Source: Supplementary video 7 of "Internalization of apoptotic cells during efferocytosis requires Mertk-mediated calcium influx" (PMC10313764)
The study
The authors examine what calcium inside phagocytes does during efferocytosis, the uptake of apoptotic cells, using cultured mouse macrophages, calcium chelation, inhibitors and gene knockouts.

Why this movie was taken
It tests two inhibitors of a pathway that phosphorylates myosin light chain. W-7 blocks calcium binding to Calmodulin; ML-7 inhibits the kinase activity of myosin light chain kinase. The cells are mouse bone marrow-derived macrophages stained with CellMask (green, plasma membrane). The targets are Cy3-labeled polystyrene beads coated with phosphatidylserine (PS), 6-8 µm wide, standing in for apoptotic cells (magenta). Three panels, left to right: Ctrl (control), W-7 (2.5 µM), ML-7 (25 µM); inhibitors were added together with the beads. Yellow asterisks are the authors' marks for beads being engulfed. Time-lapse confocal microscopy at 37 °C, one image every 20 s for 30 min; no clock is printed. Scale bar 20 µm.

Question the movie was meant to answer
How do macrophages handle PS beads over time in control, W-7 and ML-7 conditions, and does the time needed to internalize a bead differ between them?

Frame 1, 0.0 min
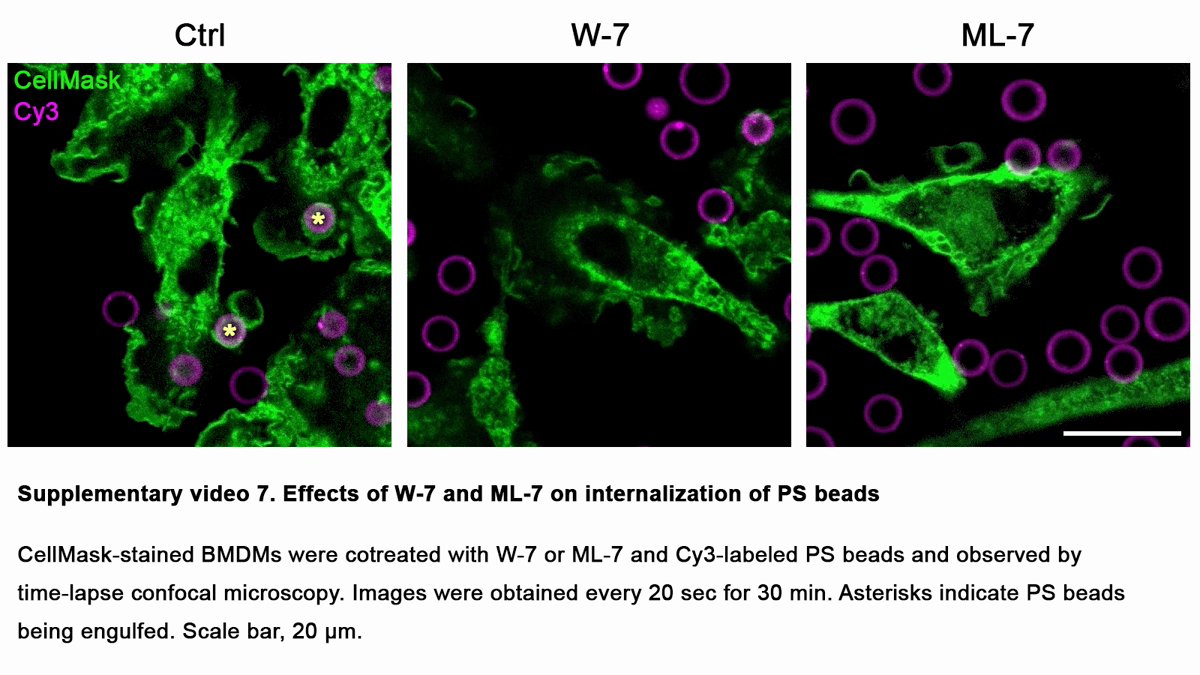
Macrophages clear dying cells by recognising phosphatidylserine (PS) on their surface. Here PS-coated beads supply that "eat-me" signal without the other signals of a dying cell. In other work, PS receptors and their bridging proteins trigger actin assembly, which pushes a membrane cup around the target; myosin II can then help tighten the cup, close it and draw the phagosome inward. Calcium-loaded Calmodulin activates myosin light chain kinase, which phosphorylates myosin light chain and switches on this contractility. W-7 blocks the calcium-sensing step and ML-7 the kinase, so if the pathway drives internalization, both should slow it.

The control macrophages are already engaged: they carry ruffled, sheet-like margins, and CellMask-stained membrane rims the two marked beads, one at a broad lamella and one beside a curled membrane loop. Whether either cup is sealed cannot be told from one optical section. In W-7, most beads lie free, with a few at cell edges. In ML-7, two beads sit against the upper border of a large spread cell with membrane signal where they touch, so binding at least seems possible, but none is marked as being engulfed. These starting differences may reflect chance contacts or timing, since the drugs arrived with the beads; the rate of progress from here is the real test.

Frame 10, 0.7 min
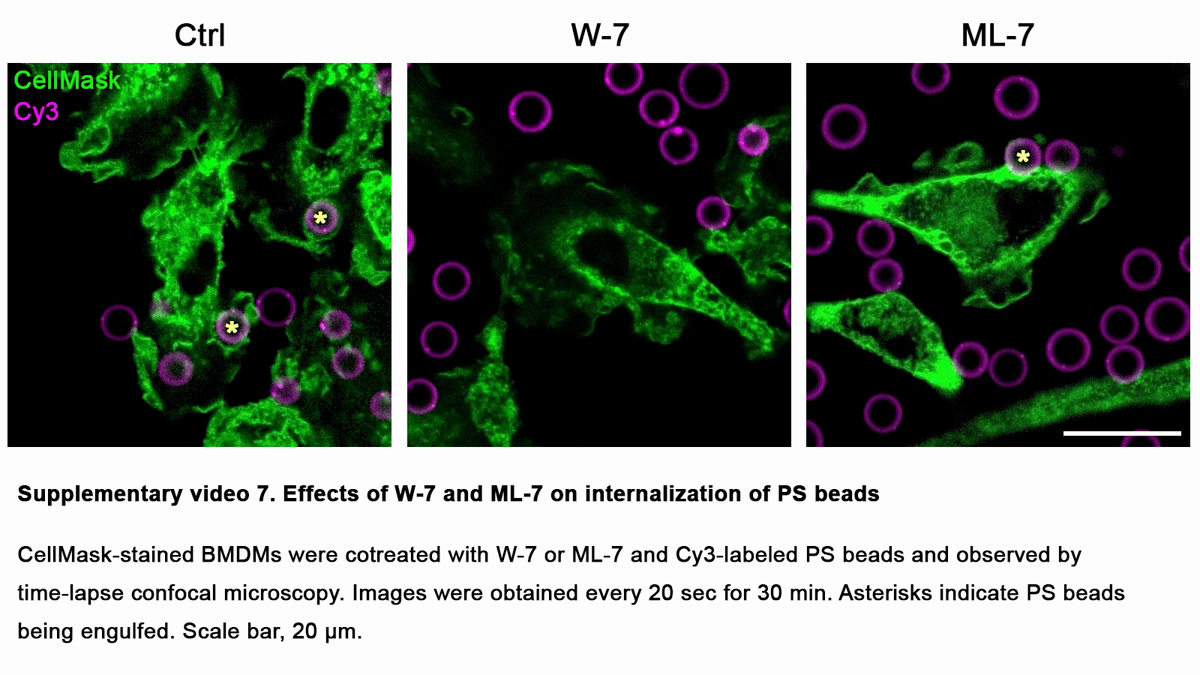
The control macrophages are remodelling the membrane around their targets within tens of seconds. At the upper marked bead, the broad lamella thins to a narrow band running to the bead, while at the lower one the curled loop shrinks against the bead's side. Both beads stay rimmed by CellMask and barely shift. Sheet retraction or folding onto the target would fit, probably through actin turnover with some myosin pull, but a ruffle leaving the optical section could look similar, and neither bead has clearly moved deeper into its cell.

The ML-7 cell now has its first bead marked as being engulfed, one of the two already resting on its upper border. That supports the earlier suspicion of real binding and suggests engulfment can begin with the kinase inhibitor present, though 0.7 min may be too short for full inhibition. The W-7 cells keep ruffled margins, but no bead is marked and free beads merely drift. Internalization rates cannot be compared yet.

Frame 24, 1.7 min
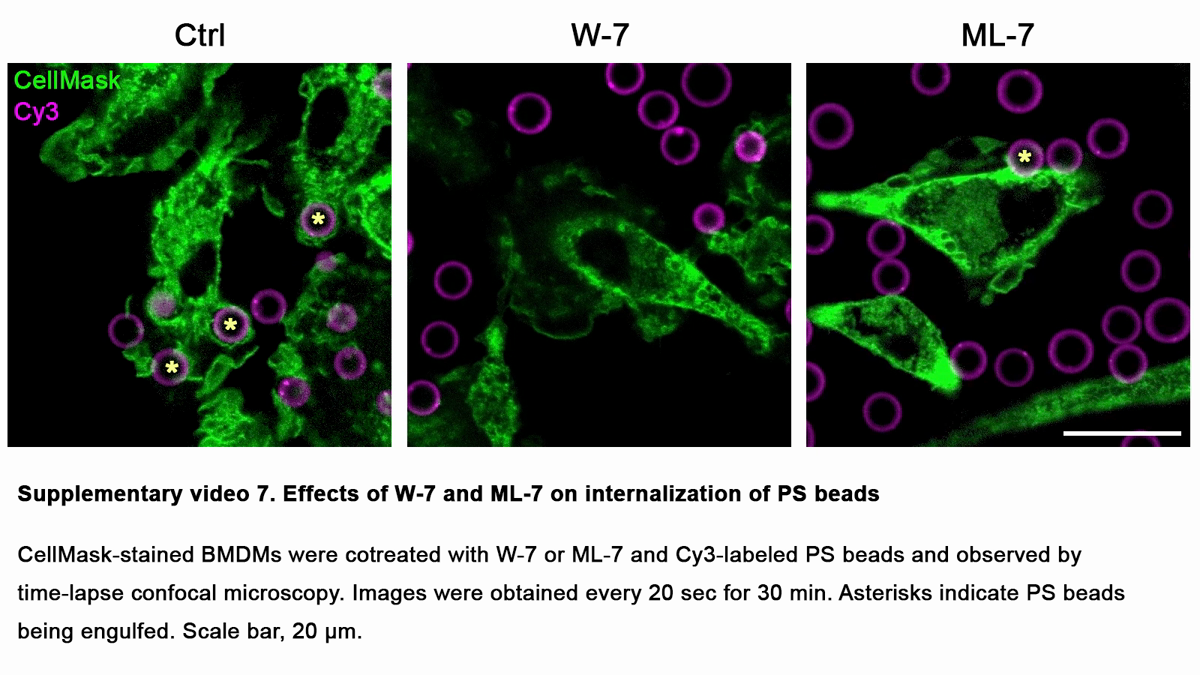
The control macrophages are advancing their cups, and the central one is handling several targets at once. Around its first marked bead, CellMask now traces a nearly continuous loop, so the cup has probably wrapped most of the bead's circumference, though closure above or below this plane is unproven. A third bead is newly marked where this cell's lower lamella has shrunk to membrane patches against it. Local actin disassembly and retraction could concentrate membrane there, with myosin's share still a guess.

At the upper bead, membrane now curves around the far side, while the thin band once reaching it has become a separate patch in this section. That weakens the earlier idea that the band was folding onto the bead.

The ML-7 cell still ruffles and extends a thin sheet beside its marked bead, which stays at the border, so protrusion persists without visible inward movement. The main W-7 cell keeps reshaping its broad lamella, away from most beads, and none is marked. Lack of contact could explain this for that cell, but two beads already touch the cell beside it with CellMask at the contacts, so slow initiation under W-7 is also possible.

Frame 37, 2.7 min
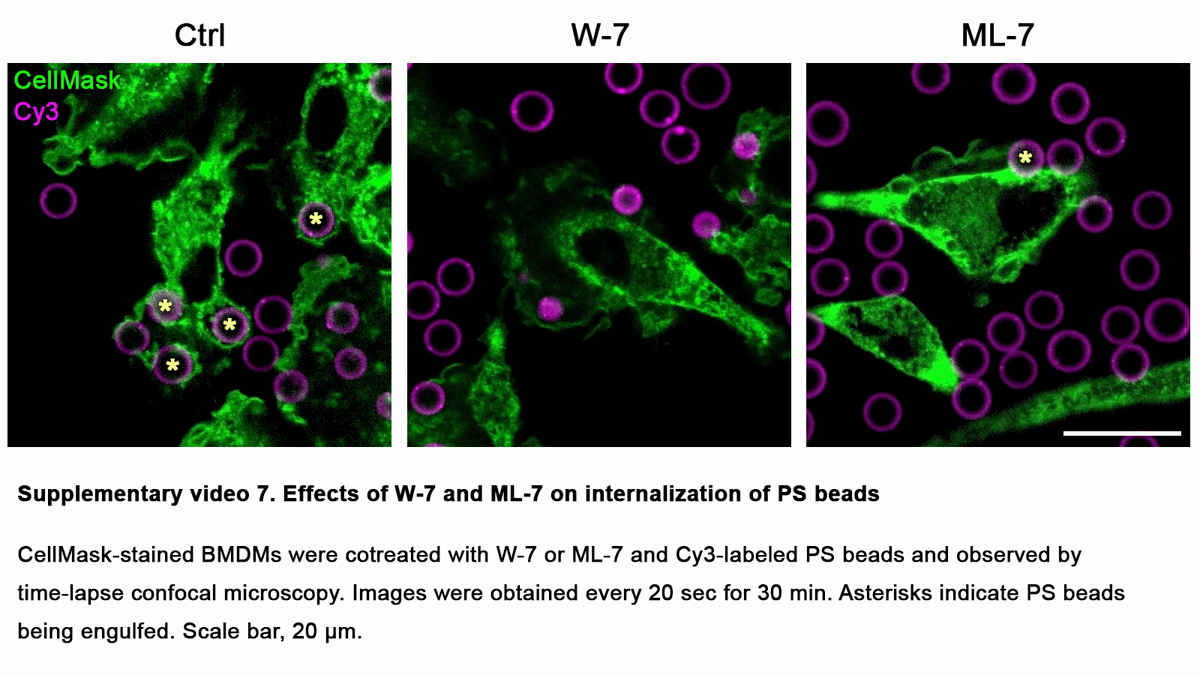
The central control macrophage is now committing to several targets at once, sending membrane out to reach beads as well as wrapping those already held. A thin membrane arm curls around the outer side of a previously bare, unmarked bead, which shifts slightly toward the cell, while the bead beside the cell's waist is newly marked, with CellMask already over its face. The first bead keeps its near-complete loop as the sheets below shrink. Local actin assembly probably drives the arm, and membrane and actin may be recycled from retracting sheets. All marked beads stay almost in place, so wrapping is outpacing inward transport.

In W-7, one bead has settled over the broad lamella and another near its edge, so lack of contact alone will be a weaker explanation if neither is taken up. In ML-7, new beads touch the edges of both cells with CellMask at the contacts, favouring intact binding, yet the marked bead remains at the border. A delay is possible but not yet established.

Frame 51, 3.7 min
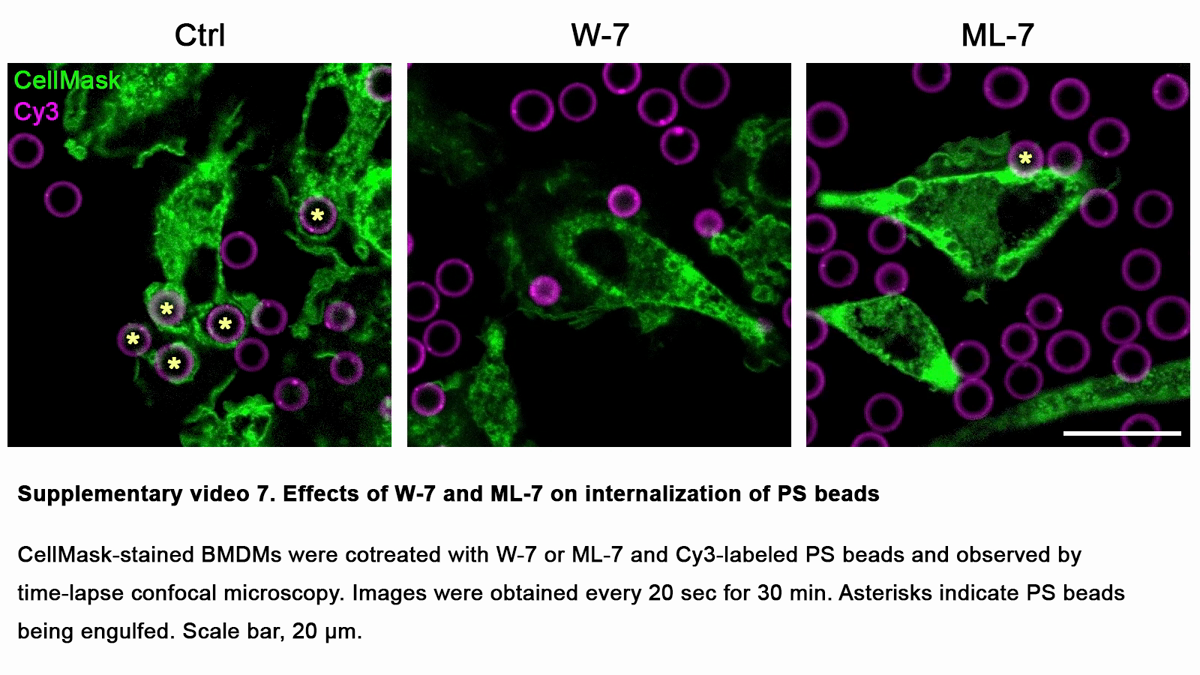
The central control macrophage keeps recruiting targets, but its cups are not all closing steadily. The outer bead reached by the membrane arm is now marked as being engulfed, yet CellMask along its outer side soon thins, so the arm has probably retracted, slid over the bead or left this section; that early wrap was not clearly a stable cup. Meanwhile the waist bead gains a thick membrane cap, and a new flap pushes from beside the first wrapped bead onto an unmarked neighbour, overlapping it at the contact. Local actin assembly would explain such fast, directed extension, while the marked beads still move little.

In W-7, the bead over the lamella slides about 3 µm, roughly half its width, without gaining an evident membrane rim, so it is probably still only loosely held. One bead at the right-hand cell fades from view without being marked, so it may simply have left focus. In ML-7, the ruffled sheet broadens beside the marked bead, which remains at the border. Protrusion therefore persists with ML-7 while inward progress is not visible, but a delay still needs longer observation.

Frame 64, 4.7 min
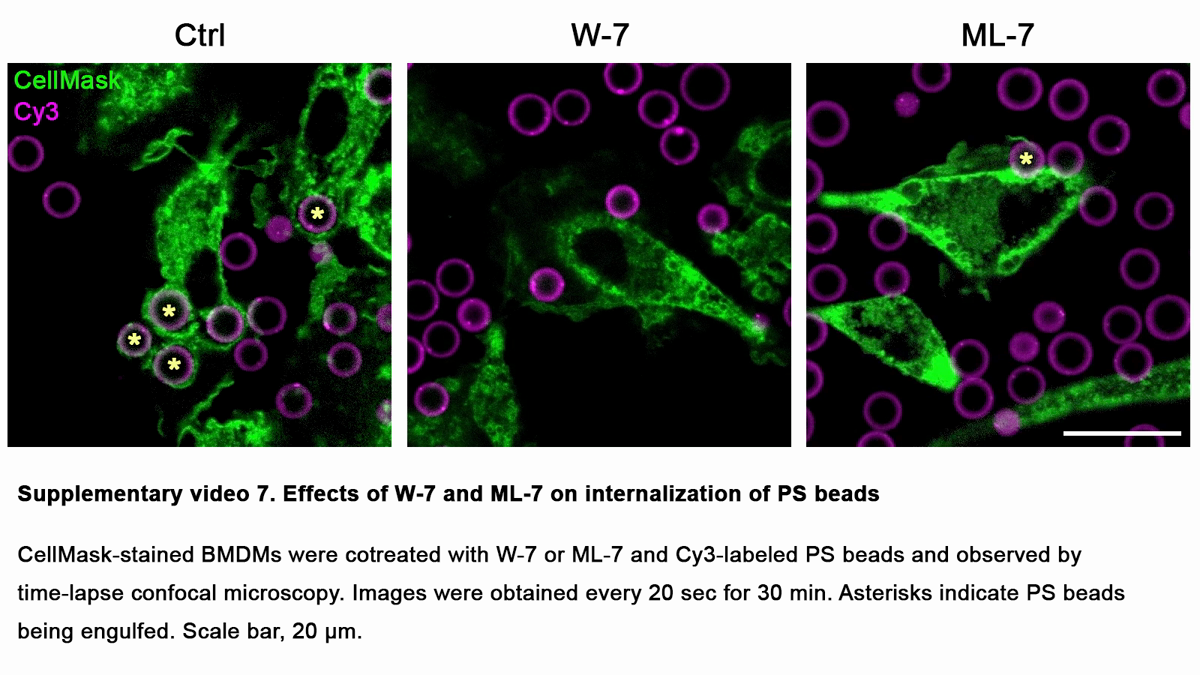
The central control macrophage has probably finished its first uptake. Between about 4.0 and 4.4 min its first wrapped bead loses its mark while staying surrounded by CellMask, so the authors probably count it as internalized. It was already marked at the start, so its engulfment took at least about 4 min. The bead barely moved sideways; probably the cup's margin closed over it, although sealing itself is not resolved here. The same cell rebuilds a failing cup: around the outer bead, whose early wrap had thinned, CellMask returns to nearly the whole rim within about a minute, probably through renewed actin assembly. At the waist bead, the cap becomes a thick membrane collar and the bead's hollow outline sharpens, so it has probably shifted along the viewing axis, perhaps drawn inward. Leaf-like sheets meanwhile spread from the cell's far end, so protrusion there continues alongside uptake.

In W-7, the bead over the lamella sinks into the section without gaining a clear CellMask rim, and none is marked. In ML-7, the sheet beside the marked bead narrows, but the bead stays at the border. It has been marked for only about 4 min, close to the control minimum, so a delay is not yet shown.

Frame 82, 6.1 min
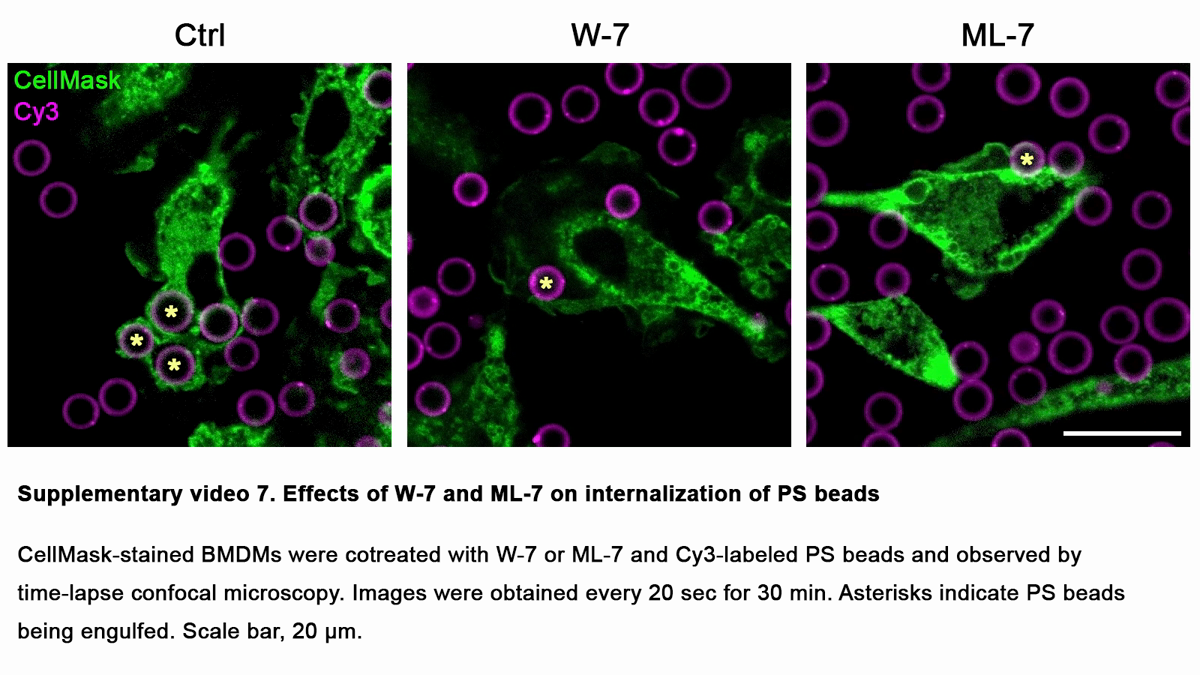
A second control macrophage has probably completed an uptake. Its upper bead loses its mark by about 4.9 min while staying at the cell's lower end, rimmed by CellMask with a thin membrane strand beneath. It was marked from the start, so engulfment took at least about 4.7 min; both control times are therefore minimums. The central macrophage keeps its other three marked beads in collars with little inward movement. Its far-end leaf-like sheets shrink to fragments, so protrusion there was transient, perhaps through actin disassembly.

The W-7 cell has its first marked bead, the one over its lamella since about 2.7 min. Engulfment can thus begin with W-7, apparently after a lag, though no clear CellMask rim surrounds it, so the cup may lie outside this plane.

In ML-7, the neighbouring sheet arches into a loop as protrusion continues, but the marked bead remains at the border after about 5.4 min. That exceeds both control minimums and hints at slow completion, without proving it.

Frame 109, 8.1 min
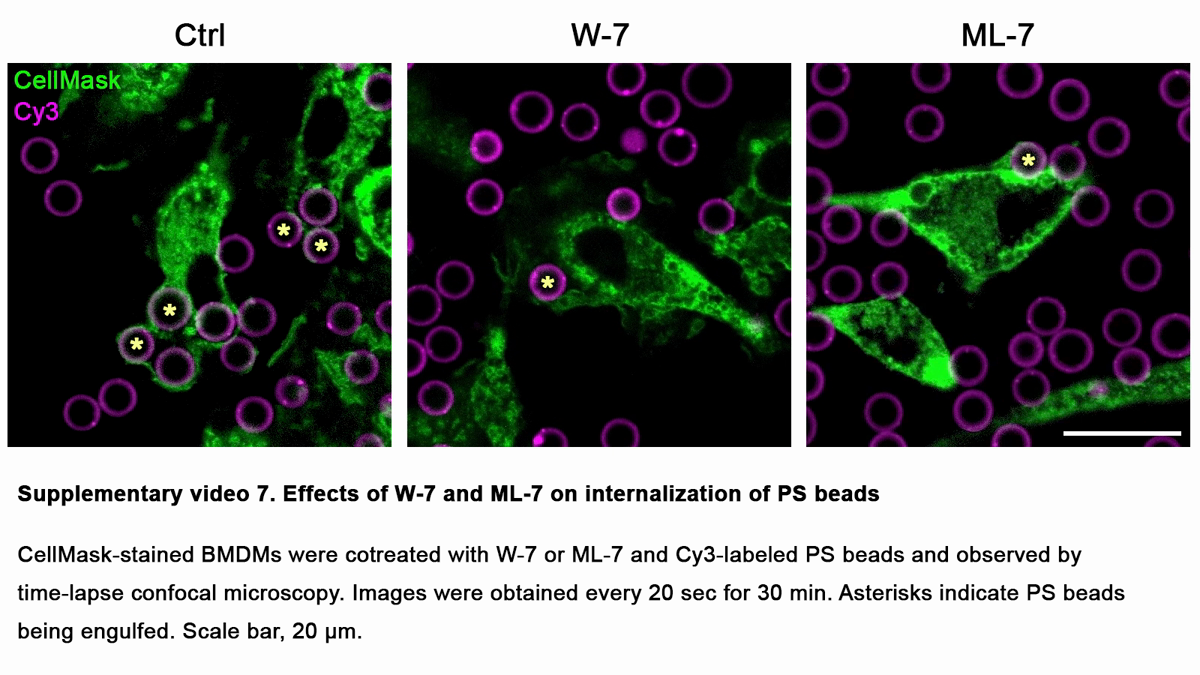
The control macrophages are finishing one uptake and starting others, so a full phagosome does not stop a cell engaging new targets. The central cell's lower bead loses its mark by about 6.7 min while still cupped by membrane. It is probably the bead marked by 1.7 min, which would give about 5 to 6 min with both start and end seen. Its waist bead is still marked after at least 5.4 min, so control timing varies. The second macrophage engages two more beads beside its completed one, marked by 6.4 and 7.8 min; the first sharpens into a ring, probably by shifting along the viewing axis.

In W-7, the lamella frays into thin strands, perhaps retraction fibres, while its marked bead stays put without a clear CellMask rim. In ML-7, the arched sheet collapses into a thick membrane wedge against the marked bead, and the ruffle on the cell's opposite side shrinks. Membrane still gathers there, yet the bead remains at the border after about 7.4 min. That strengthens the case for slow completion rather than failed binding, but it is one bead.

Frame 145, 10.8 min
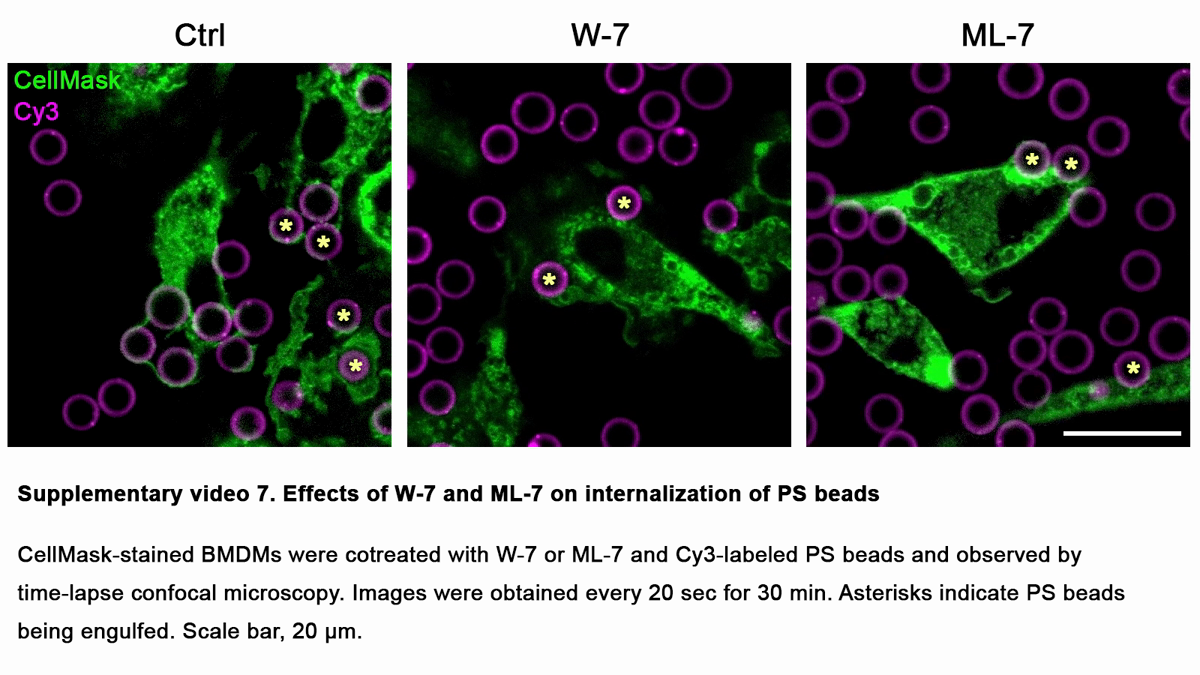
The central control macrophage has probably completed its last two marked uptakes. The waist bead loses its mark by about 8.5 min and the outer bead by about 9.9 min, both still rimmed by CellMask at the cell's edge. They took about 6.5 min each, close to the earlier lower bead, so losing the mark does not require much inward transport. A third control macrophage now spreads a broad lobed sheet around one bead, marked by 9.0 min, then engages its neighbour by 10.3 min; local actin assembly probably drives that advance.

In ML-7, CellMask reaches round more than 90% of the first bead's outline in this section by about 9.5 min, so its cup is nearly complete here, yet it is still marked at the border after about 10 min, longer than any control uptake timed so far. That strengthens the case for delayed completion. Its neighbour and a bead at the elongated lower cell are marked by 9.0 min, after both had lain against their cells since the start. Initiation therefore occurs but may also be slow, although the third control macrophage's beads lay near it for minutes too.

The W-7 cell engages a second bead by 9.9 min, about 7 min after it settled at the cell's margin. Its first has been marked for about 5 min, within the control range, so slower completion is not yet shown there.

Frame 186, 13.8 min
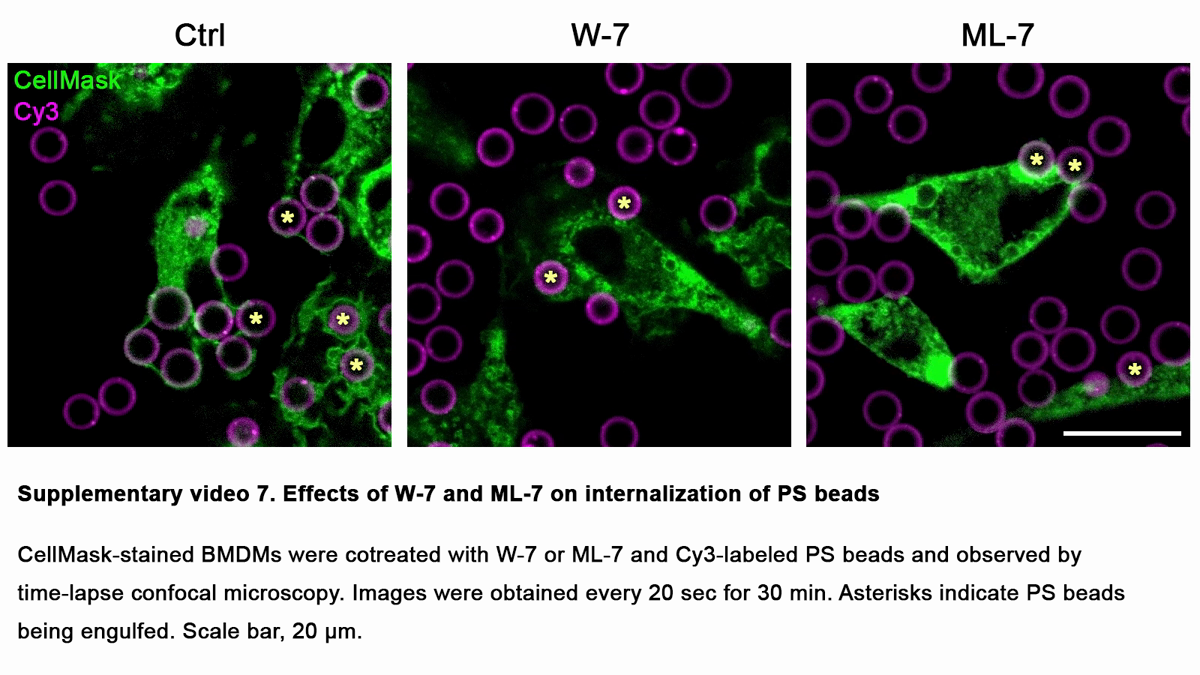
The control macrophages keep completing and starting uptakes, while the drug-treated cells hold their beads without visible completion. The second control macrophage's inner bead loses its mark between 13.3 and 13.8 min, about 7 min after marking, while the adjacent one stays marked. All three of this cell's beads shift about 1.5 µm toward its body during the interval, so inward transport is visible here, slow and including beads already counted as internalized. The third macrophage closes its sheet into CellMask collars around both beads by about 12 min, then breaks into thin, curled ruffles by 13.8 min, probably as actin turns over at its margin. The central cell begins another uptake by 13.3 min. Cy3 signal also appears over its body, perhaps a bead moving into this plane, inside or above the cell.

In W-7, the first bead is still marked after nearly 8 min, only just beyond the timed control uptakes. CellMask now covers about 60% of its outline, up from a third, as the frayed lamella draws back beside it, so wrapping advances late. New beads settle beside this cell unmarked. In ML-7, the first bead remains at the border, almost fully rimmed, after about 13 min, while its neighbour stays rimmed on its cell-facing side only. A need for myosin activation would fit, but myosin itself is not seen and few beads are involved.

